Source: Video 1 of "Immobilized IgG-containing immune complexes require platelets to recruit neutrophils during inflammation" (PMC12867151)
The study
The authors perfuse isolated human blood cells through coated microfluidic capillaries to study how neutrophils and platelets interact with immobilized IgG-containing immune complexes under flow, as a model of antibody-driven inflammation such as rheumatoid arthritis. They also use arthritic mice.

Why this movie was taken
It is the condition without platelets, paired with another movie in which platelets are present. Human neutrophils, isolated by negative selection, are perfused through a channel coated with immune complexes (heat-aggregated human IgG) at a shear stress of 2 dyn/cm². The methods say neutrophils are labelled with CellTracker Green (CMFDA), a dye that marks whole cells; here the fluorescence appears in greyscale, in a single panel. Magnification 200x, one frame every 30 s, starting after 3 min of shear stress. The printed clock (min:s) runs from 03:00 to 12:00 in the usable frames. Scale bar 50 µm.

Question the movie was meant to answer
How do neutrophils behave on a surface coated with immune complexes under flow when no platelets are present?

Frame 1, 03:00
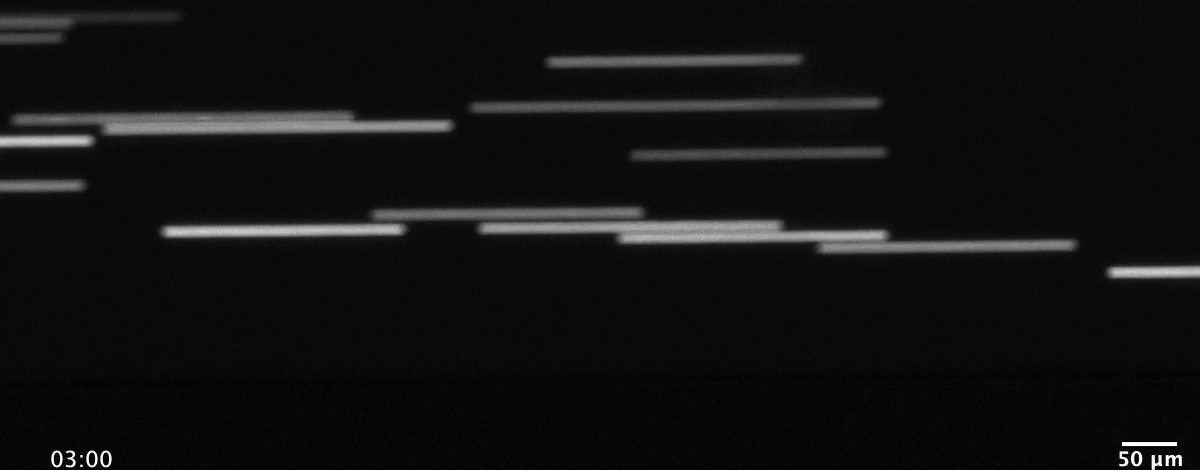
Human neutrophils are being carried in flow over a floor of heat-aggregated IgG, a stand-in for the immune complexes deposited in an arthritic joint or vessel wall. Neutrophils recognise clustered IgG through low-affinity Fcγ receptors, mainly FcγRIIA and the abundant FcγRIIIB. In other work, engaging these receptors can tether cells, activate β2 integrins such as Mac-1, and drive spreading. Under flow, however, a bond must form during a brief contact and then hold against drag. Vessel walls usually solve this with selectins, and activated platelets can do so by presenting P-selectin to neutrophil PSGL-1. With platelets left out, the experiment asks whether immune complexes alone can capture neutrophils at 2 dyn/cm².

After 3 min of shear, the neutrophils in view are passing through rather than stopping. Each CellTracker-labelled cell is drawn by its motion during the exposure into a straight streak about one cell wide and, where both ends are visible, roughly 220–370 µm long. No compact, stationary cell body is evident, so stable adhesion has not begun here. The longer streaks belong to faster cells, probably travelling farther from the wall, so some may never touch the IgG. One exposure cannot exclude brief contacts.

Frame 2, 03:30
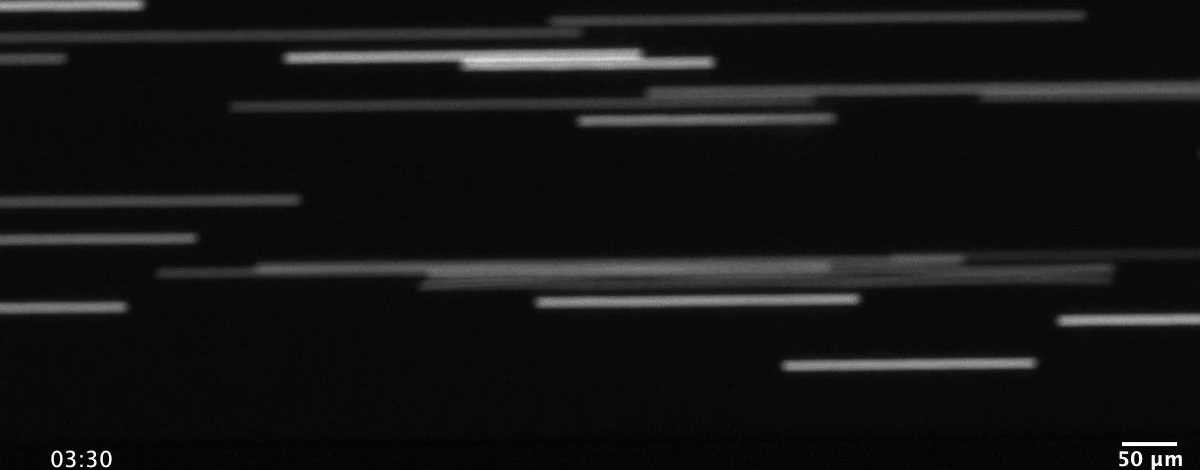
Neutrophils still pass over the immune complexes without being held. Thirty seconds is ample time for a free cell to cross the field, so these are almost certainly new arrivals, whereas an arrested cell would have stayed as a compact body in the same place; none appears.

The cells also show little sign of being slowed. The shortest complete streaks remain about 230 µm, as at 03:00, which probably marks free drift near the wall; rolling neutrophils would leave much shorter ones. Streaks are even along their length apart from overlaps, giving no sign of a pause within the exposure. Several fainter streaks now reach about 480–530 µm, probably from cells in faster fluid farther from the wall, their dye signal spread over a longer path.

Probably, FcγR–IgG bonds form too slowly or rarely to brake cells at this shear without a selectin-type tether. Too little wall contact could look the same.

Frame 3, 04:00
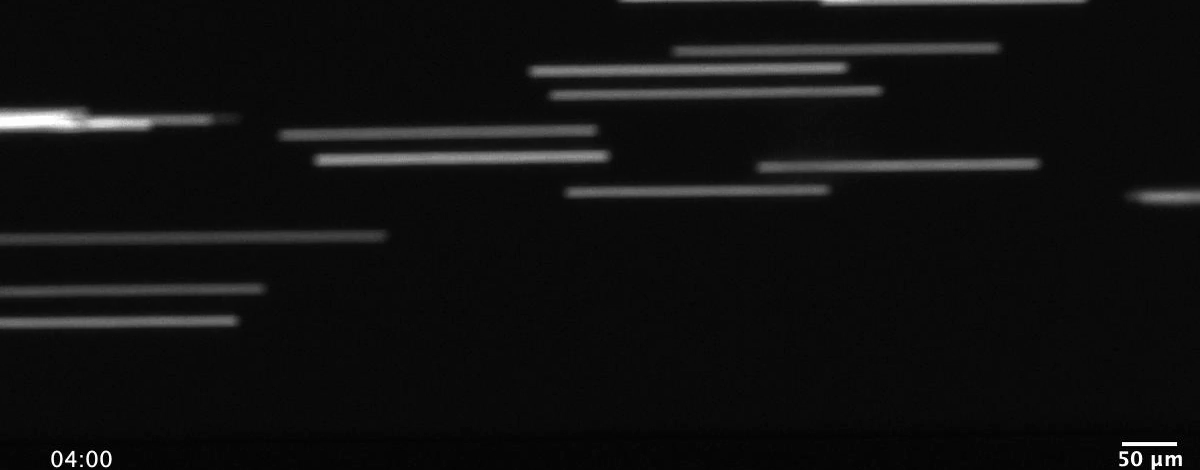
Most neutrophils continue to pass over the immune complexes without being held. The streaks at 03:30 have all been replaced by a new set, and the complete ones, about 240–300 µm long, again have a shortest length close to 230 µm. A minute of further exposure to the IgG surface has therefore not visibly slowed the cells travelling nearest the wall, which fits FcγR–IgG bonds rarely forming or holding at this shear.

The exception is a very bright, stepped group at one edge of the field, with several blunt ends and a fading tip. It is probably several neutrophils travelling close together, perhaps as a small clump, so that their dye signals add up. Slowing could also brighten them, because a slower cell leaves more light at each point, and the uneven signal would allow a brief interaction with the surface. A shorter visible segment at the opposite edge also has a tapered end. Both are cut off by the field, so neither shows arrest; an adherent cell would have to stay in place in later frames.

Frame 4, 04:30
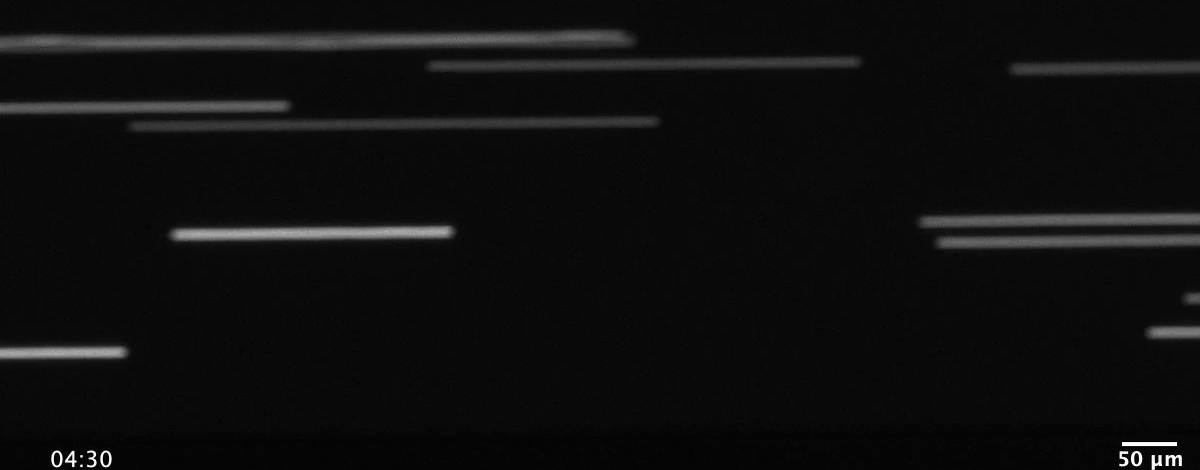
The immune-complex surface still holds no neutrophils in view. The bright, stepped group at 04:00 has gone from its place, as has the tapered segment at the opposite edge, so any slowing there did not become arrest within the field. This favours passing neighbours or a small clump over captured cells, although brief contact remains possible.

The new neutrophils travel at clearly different speeds: complete streaks are about 255, 390 and 480 µm long, and the shortest is the brightest. That is expected if slower cells near the wall spend longer over each point. Even this slowest complete track stays near the shortest lengths seen before, with an even signal and no sign of braking.

One long track, at least 570 µm, looks faintly braided, probably two neutrophils travelling together and tumbling in shear, or two overlapping paths. Its length indicates fast flow away from the IgG, so pairing there need not reflect FcγR engagement with the coating.

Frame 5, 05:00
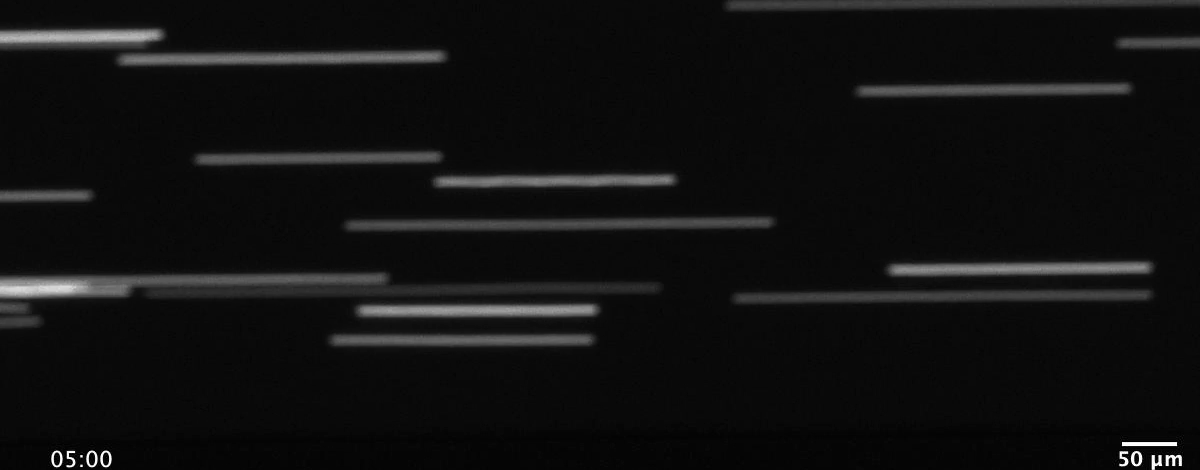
More neutrophils are now passing over the immune complexes, but none is held. About seventeen tracks are visible against roughly ten at 04:30, and all occupy new paths, so the extra signal is cell delivery rather than accumulation.

Several complete tracks cluster at about 220–250 µm, essentially the shortest lengths seen since 03:00. A shared minimum speed among several cells is what fluid drag would set for cells drifting close to the wall, whereas intermittent FcγR–IgG bonds should scatter cells to lower speeds. This somewhat weakens the idea that neutrophils simply fail to come near the coating, although actual contact is not resolved.

One of these slow cells leaves a rippled track. It is probably an irregular cell or a doublet tumbling in shear; it travels as far as its smooth neighbours, so the ripple is unlikely to mean repeated sticking. The brightest patch, at the edge, lies where tracks overlap, so it need not be an arrested cell.

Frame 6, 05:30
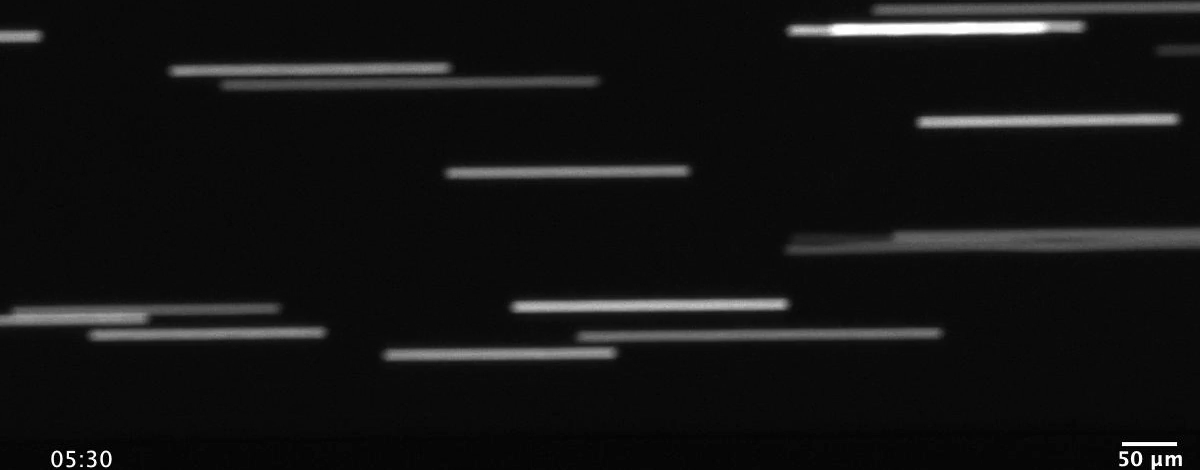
The immune-complex surface still captures no neutrophils in view: about as many cells are passing as at 05:00, all on new tracks, with no compact body left behind. The bright edge patch at 05:00 has dissolved into ordinary separate tracks, confirming that it was overlap rather than an arrested cell.

The slowest cells again cluster, with complete tracks of about 210–250 µm. The minimum is slightly below the earlier 230 µm, but the difference is small and more cells are now sampled, so it is weak evidence for braking by FcγR–IgG bonds.

One very bright track has dimmer ends and a saturated middle. It is best explained by two neutrophils following nearly the same path about 35 µm apart, each travelling roughly 230 µm, so their dye signals add where the paths overlap. A cell pausing there is less likely, because both ends match normal drift. These two probably share a streamline; neither appears to hold the other back.

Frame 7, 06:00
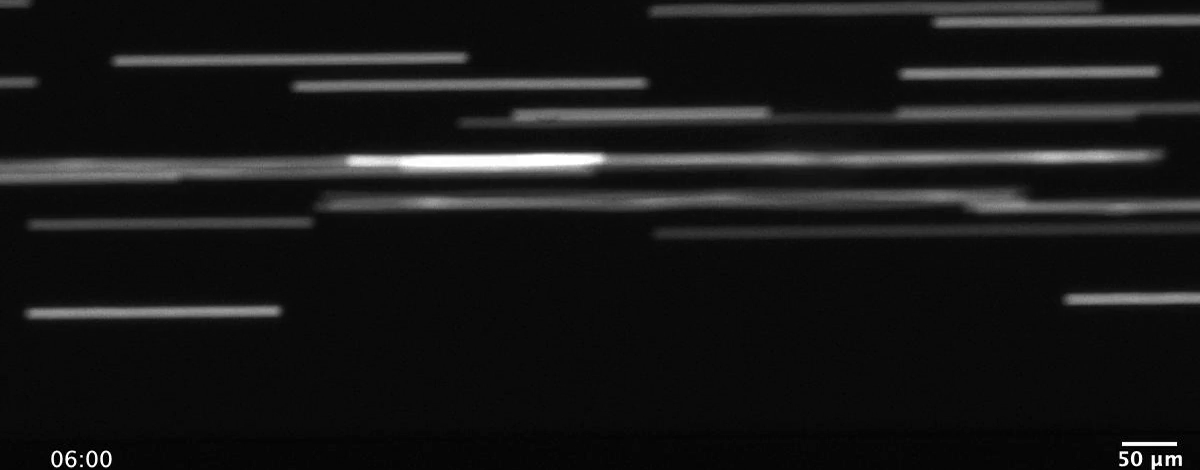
Neutrophils still pass over the immune complexes without arresting, but some now appear to travel as small groups. Two rippled tracks run through the middle of the field, one about 640 µm long and the other probably longer still. Cells this fast should look dim, because their dye is spread over a long path, yet these tracks are about as bright as those of slow single cells. Each therefore probably carries several neutrophils, and the periodic brightening and braiding fit a clump tumbling in shear. Whether the cells stick to one another or merely travel close together is unresolved, and their speed places them away from the IgG.

The saturated segment has blunt ends and lies on one of these tracks, so overlapping paths explain it best. A slow cluster drifting there is possible, but it is far too elongated to be an arrested cell.

Several single cells again cover about 230–235 µm, so the slightly lower minimum at 05:30 was not the start of progressive braking by FcγR–IgG bonds.

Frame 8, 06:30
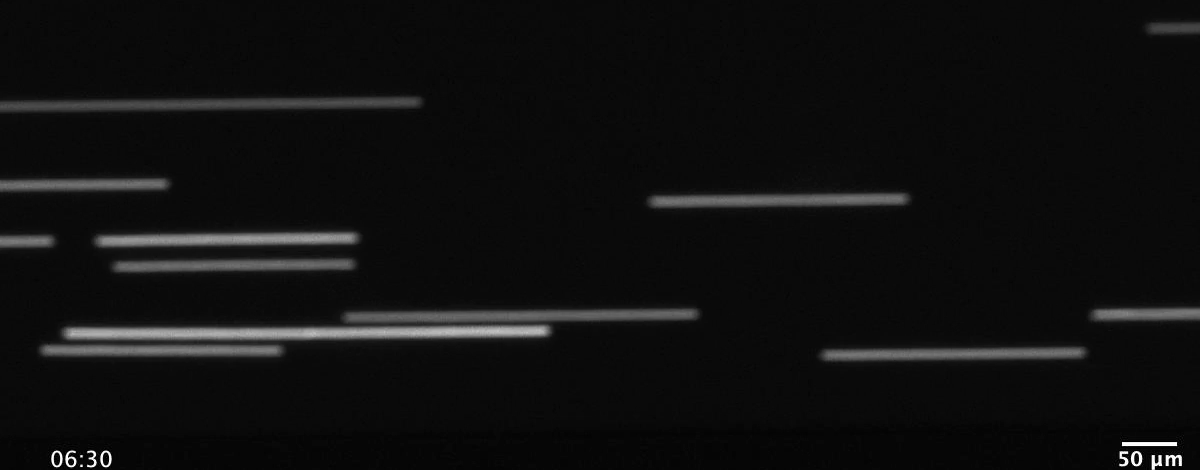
The immune-complex surface still retains no neutrophils. The rippled tracks and saturated segment at 06:00 have cleared without leaving a compact body behind, so the suspected clumps were not captured within the field. The roughly twelve tracks now present are smooth, so any clumping was intermittent rather than a steady build-up of neutrophils sticking to one another.

Five complete single-cell tracks again fall at about 215–240 µm, the near-wall drift speed seen since 03:00. One long track, about 440 µm, is unusually bright for a fast cell and has a slight bright spot near its middle. It is probably two slow neutrophils in single file, each covering about 220 µm, with their paths just meeting end to end. If so, both kept the usual near-wall speed.

After another 30 s, FcγR engagement with the IgG, if it occurs, is still too brief or weak to slow these cells visibly. The sparser traffic is a drop in passing cells, not a change in adhesion.

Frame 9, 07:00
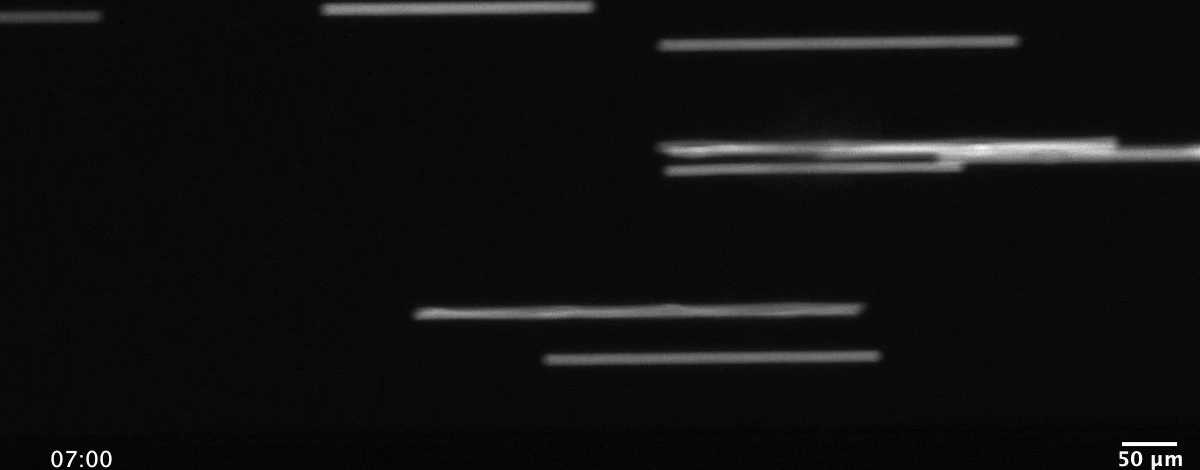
Neutrophils still flow past the immune complexes without arresting, but small groups have reappeared. All the tracks from 06:30 are gone and about eight new ones replace them, none ending in a compact, stationary body. The slowest complete track is about 245 µm long, so this small sample gives no sign that FcγR–IgG bonds are braking cells after 7 min of shear.

Two faster tracks, each about 405–415 µm long, are rippled, and the brighter one splits into strands that meet again. Independent cells in smooth laminar flow should leave straight, parallel tracks. Repeated weaving therefore suggests neutrophils turning around one another, probably as loose doublets or a small clump. This strengthens the tumbling explanation from 06:00, although what holds them together is unknown; clumping could have begun before they reached this field. The brightest stretch lies where this track overlaps neighbouring paths, so it is not evidence of capture.

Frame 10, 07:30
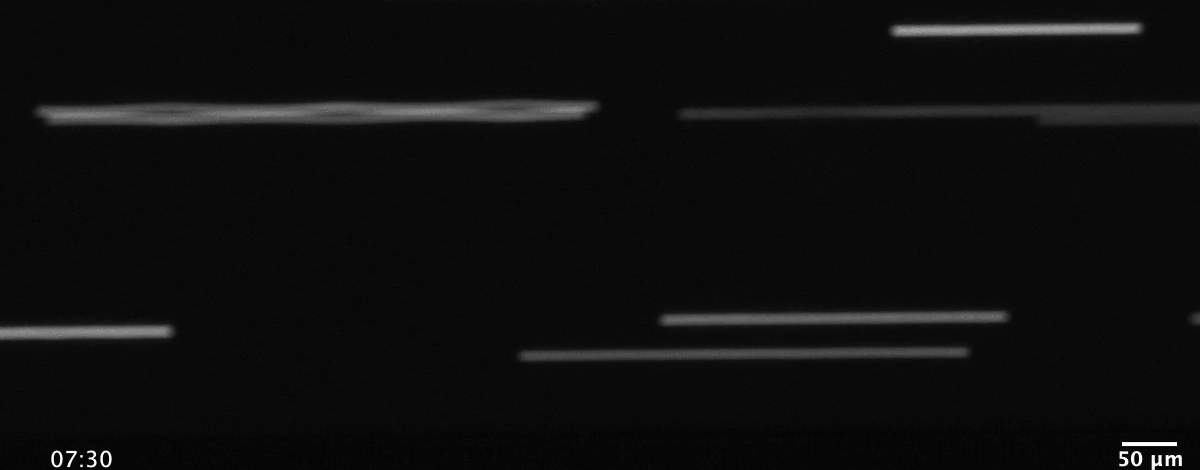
Neutrophils continue to pass over the immune complexes without arresting, and one pair now shows clearly how groups travel. Two cells leave intertwined strands that part and meet about every 155 µm and start and finish almost together over roughly 510 µm. Such regular weaving at a shared speed is best explained by a doublet tumbling in shear, strengthening the interpretation at 07:00. If the cells are touching, that spacing places them very roughly 20 µm above the wall, beyond reach of the IgG. Their bond could be an adhesion molecule or simple stickiness after isolation; the movie cannot tell.

The suspected clump from 07:00 has gone without leaving a captured cell. The slowest complete single-cell track, about 225 µm, keeps the usual near-wall speed, while others cover about 315 and 410 µm. So neutrophils may hold together in flow while FcγR contact with the coating still produces no visible braking. The short bright end at the field edge is probably a clipped track, not a stationary cell.

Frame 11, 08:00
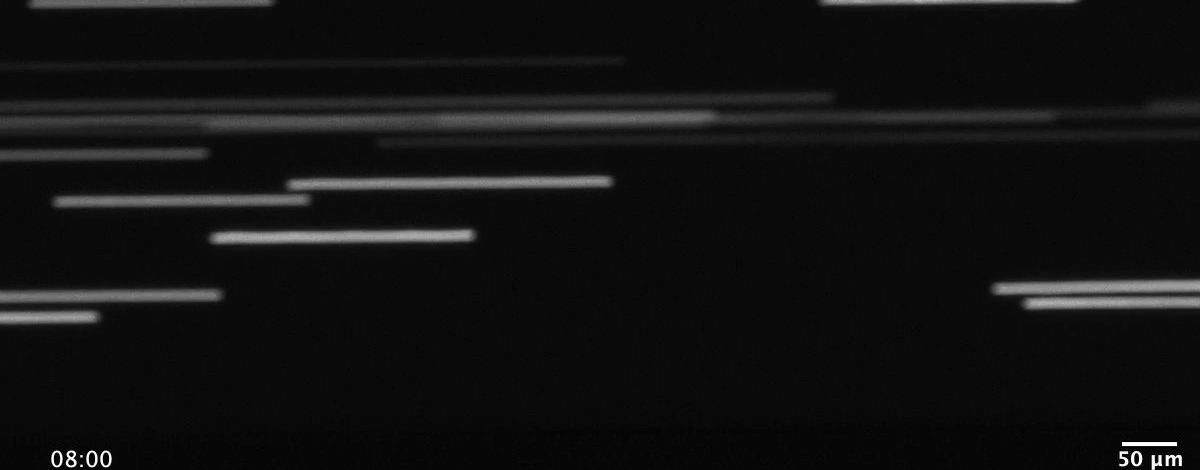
The neutrophils still drift over the immune complexes without being held. The woven doublet at 07:30 has left, no compact body remains, and the short bright end at the field edge has gone, confirming that it belonged to a passing cell.

About fifteen new tracks span a wider range of speeds. Four bright cells cover about 225–240 µm, the usual near-wall drift, while three faint, cut-off tracks run at least 580–770 µm. In shear flow, such a speed difference probably places the fastest cells more than three times farther from the wall, where FcγR cannot reach the IgG. Only part of the passing population therefore tests the coating, yet those slow cells still show no added drag after 8 min.

The bright stretch within a long, stepped band fits two fast cells' paths overlapping, rather than a pause. Two neighbours near the edge travel straight and separately, unlike the earlier doublet, so proximity alone does not produce weaving.

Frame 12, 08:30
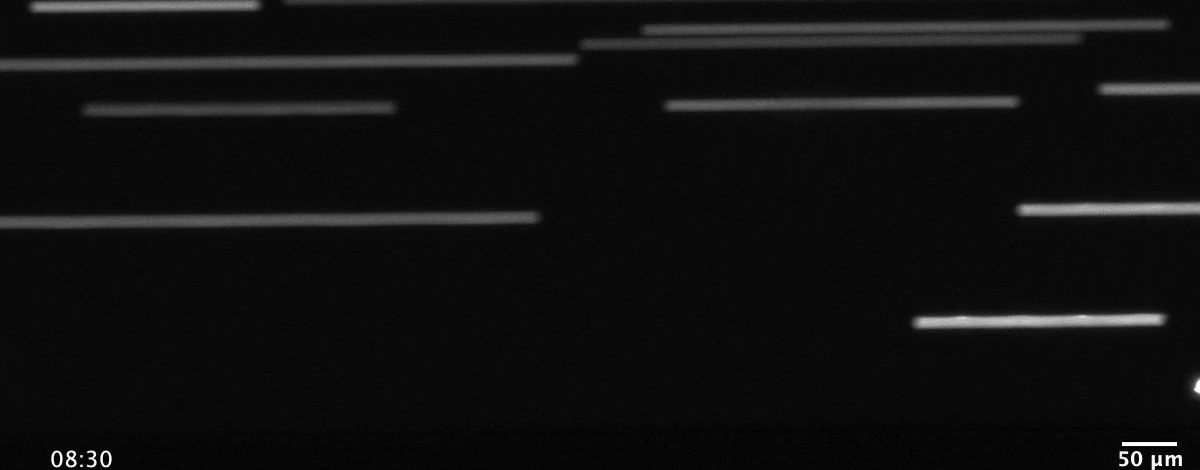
A first candidate for neutrophil capture appears on the immune complexes: a very bright, compact body, cut off by the downstream or upstream field edge, where the view was empty at 08:00. A cell that stays put concentrates its dye in one spot, so arrest would explain the saturation; the clipped end of a bright passing clump could look the same. Only persistence can settle it.

The other neutrophils, about eleven on new tracks, still pass freely, the slowest complete ones covering about 205 and 225 µm. One slow cell leaves two bright nodes along one side, about 105 µm apart, probably an uneven cell or a small attached particle turning in shear. A neutrophil rolling with firm grip should advance only about its circumference per turn, roughly 25–30 µm. If each node marks a turn, this cell slides past the IgG far more than it rolls on it, so FcγR bonds are not visibly holding it.

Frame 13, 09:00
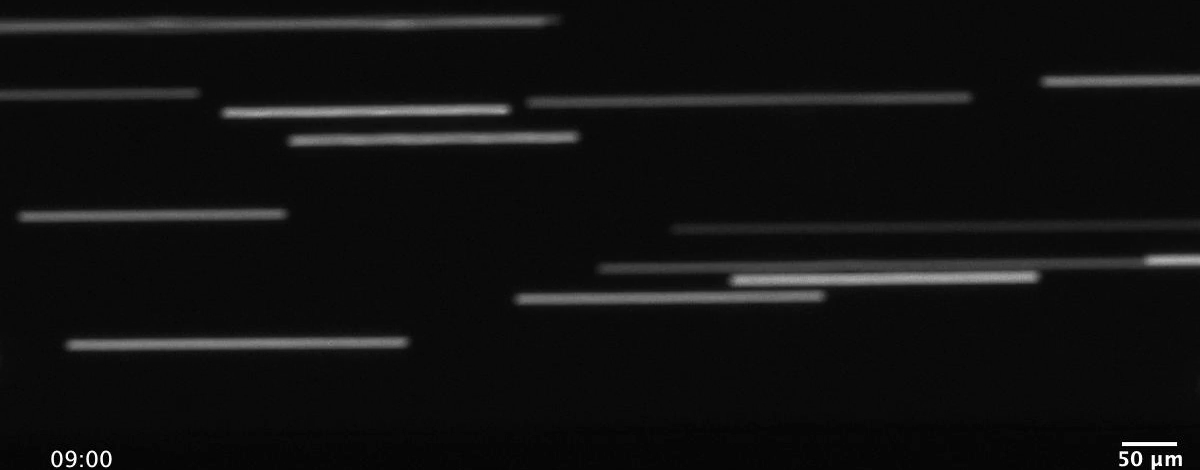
The candidate cell from 08:30 has probably stayed on the immune complexes rather than washing away. Its body no longer reaches into view, but a faint glow, absent up to 08:00, now marks the field edge beside the place it occupied. A passing cell should leave a track or nothing, so the likely source is the same neutrophil held just outside the field, about one cell width from its earlier position. It could have crept that far, or the view may have shifted slightly. One frame of glow makes arrest probable, not certain, and does not show that FcγRs form the bond.

About a dozen neutrophils pass on new paths. Six complete tracks cover roughly 240–310 µm, so the 205 µm cell at 08:30 was not the start of progressive braking. The short bright segment at the edge is probably another passing cell, clipped by the field.

One fast track, at least 500 µm long, has two faint nodes about 210 µm apart, twice the spacing on the slow cell at 08:30. Shear should turn particles at similar rates whatever their forward speed, so wider spacing in a faster cell fits free tumbling, probably of an uneven cell or small group, rather than intermittent FcγR gripping.

